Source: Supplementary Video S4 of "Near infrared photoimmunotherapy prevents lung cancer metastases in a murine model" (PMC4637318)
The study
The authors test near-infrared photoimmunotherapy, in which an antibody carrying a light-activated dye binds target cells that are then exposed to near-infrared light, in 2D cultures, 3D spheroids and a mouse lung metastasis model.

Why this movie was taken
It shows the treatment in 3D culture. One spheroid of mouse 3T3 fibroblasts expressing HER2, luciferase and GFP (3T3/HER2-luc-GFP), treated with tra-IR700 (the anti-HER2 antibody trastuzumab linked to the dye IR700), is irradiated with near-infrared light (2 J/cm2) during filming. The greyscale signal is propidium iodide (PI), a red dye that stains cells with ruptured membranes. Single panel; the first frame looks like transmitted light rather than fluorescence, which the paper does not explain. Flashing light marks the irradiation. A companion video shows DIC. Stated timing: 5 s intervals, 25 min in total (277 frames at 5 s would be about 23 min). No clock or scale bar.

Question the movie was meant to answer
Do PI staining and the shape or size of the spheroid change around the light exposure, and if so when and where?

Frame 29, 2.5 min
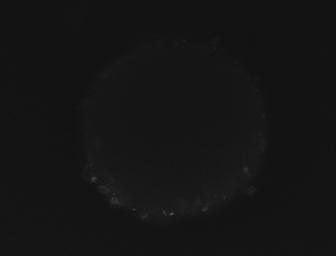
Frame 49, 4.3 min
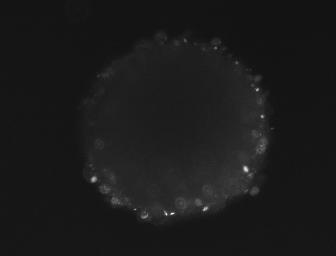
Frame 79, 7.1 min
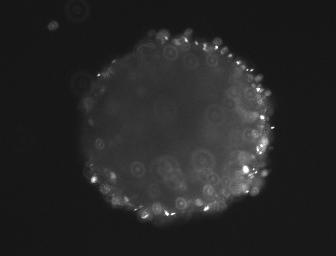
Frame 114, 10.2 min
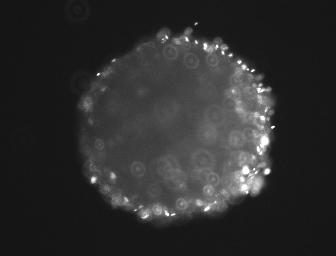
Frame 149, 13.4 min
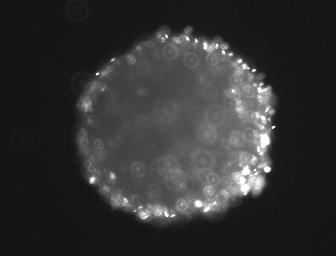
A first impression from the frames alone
Single cells hold dim PI for minutes, then step to intense PI: possible two-stage permeabilisation. Seen: the lower-rim cell is already a moderate PI-positive blob by about 4.3 min and stays nearly unchanged to about 10 min. It then becomes intense by about 12 min and holds, while its ringed neighbour barely changes, so a shared gain change is unlikely. Two other cells also go from dim to compact and bright within about 1-1.5 min. Established: wounded membranes can reseal through calcium-triggered repair, and PI stays bound to nucleic acids once inside. Inference: an early small lesion may admit a little dye and reseal or stay narrow, with full rupture minutes later. Simple entry into a permanently open cell should rise and saturate without a long pause. If real, dim PI-positive cells may not yet be committed to death.

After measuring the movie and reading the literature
Dim nucleus brightens late; cause not settled
In one movie of a light-treated cell ball, one slowly brightening dead-stained nucleus suddenly brightens much faster at about 11 minutes, but it never paused first, and the images cannot tell whether the same cell opened wider or a second nucleus stained on top of it.

The tests that would settle this, optical sections, a second dye and GFP in the same cell, cannot be run on this movie. The one identity test that could be run failed its control. The cause of the step is therefore untested.

The first reader saw a dim PI-positive cell on the lower rim wait for minutes and then turn intense, and proposed an early wound that resealed or stayed narrow before rupture.

The step is there in that one cell. From about frame 117 its brightening accelerates from 1.2-1.7 to about 6.4 counts per frame, while the ringed neighbour keeps its slow rise and the rim does not move. The signal then clips, so 'holds' carries no information.

The wait is not there. Over local background the object brightened 2.5-fold between frames 45-50 and 118-120 without stopping. Uptake slowed, but the neighbour slowed in the same way without a second step. Of 29 late sudden events, 4, including this one, fall on an earlier object of similar shape, and none of the 4 was flat beforehand. Resealing has no support here. The reader's two other cells could not be matched.

Was the step in the same cell? The added light sits about 2.1 px from the dim nucleus, which I first took as a sign of a second nucleus. But objects without a second step, put through the same test, also prefer shifts of 0.7-1.8 px, so the offset is weak evidence. Both sites inspected without a precursor show nuclei appearing in 30-45 s, so one ordinary entry can produce such a step. About 2-4 of 29 events should land on another visible nucleus by chance, which covers the 4 seen. Against this, 15 of 29 events lie on above-average contrast and the footprints overlap. I put overlap at about 45% and a slow leak followed by wider opening in the same cell at about 40%.

S2, one isolated cell, avoids overlap. Its PI rises smoothly, doubling about every 14 frames, with no plateau; a mild kink near frames 89-93 has nuclear uptake quickening as cytoplasmic uptake slows. That is one cell and weak support for nuclear filling.

The source reports only outer-cell PI staining within 25 min. The nearest paper opened, PMC5354669, already describes swelling with small dyes held out or in, then dye entry at rupture. What would be new, a slow PI leak before the step, is not shown. Nor is it shown that dim cells are uncommitted to death.

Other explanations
1. Same cell: continuous slow leak, then a wider opening or nuclear filling, no resealing (about 40%). FOR: footprint overlap, and the footprint control removes the main objection. In S2 the single cell is dim throughout first, then nuclear slope rises from 5.3 (frame 88) to 8.8 counts/frame (frame 93) while cytoplasmic slope falls from 1.8 to 1.2. AGAINST: S2 is 1 cell, has no plateau, and its kink is 1.7-fold against about 4- to 5-fold here.
2. Same cell: early lesion that reseals, then ruptures (about 5%). FOR: uptake slows before the step. AGAINST: it never stops, the ringed neighbour slows alike with no second step, and 0 of the 4 shape-matched events were flat beforehand. Bound PI cannot itself report resealing.
3. Movement, swelling or focus (about 8%). FOR: the object drifts ~1 px before the step and the spheroid swells. AGAINST: no more than 0.15 px rim drift across the step, neighbours unchanged.
4. Gain change, splice or compression (under 2%). Whole-frame and neighbour curves are smooth.

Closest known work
Nearest: PMC5354669 (opened at passages), tra-IR700 on 3T3-HER2 cells: water enters and cells swell within 30 s while calcein stays in and ethidium homodimer out; larger dyes cross after rupture. Same: two-stage permeability after this therapy. Differs: the first stage excludes the nucleic-acid dye; no dim-then-bright step within one cell. What is left as new is only an untested slow PI leak before a step, in a spheroid.
PMC5732807 (opened at passages): 3T3/Her cells swell and burst within minutes, by phase microscopy; no PI kinetics in the passages.
PMC13184561 (opened at passages): time to death after NIR-PIT varies with cell line and cell cycle; staggered onset only.
PMC3720895 (opened at passages): after electric pulses, YO-PRO-1 enters but PI does not, then swelling and massive PI uptake at rupture, while unruptured cells recover. Same idea, different injury.
PMC10288265 (opened at passages): PI entry after photodynamic treatment every 5 min; no single-cell step in the passages.
PMC9527316 (listing only): calcium-triggered wound repair.

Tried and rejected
The footprint-shift test was first read as favouring overlap; its control failed, so overlap was lowered from my earlier 55-60% to about 45%. First coordinates were wrong and the tracker jumped objects, giving a false dip near frame 120; redone at y~203.7. The ring tracker's jump after frame ~225 is tracker escape. The failed fit at frames 119-120 was dropped. All-event enrichment on earlier blobs (41 events) includes early onsets that count as their own precursor; only the 29 late events are used. The target's own growth increments before the step also sat off-centre, mostly to the right, probably affected by the bright spot beside it.

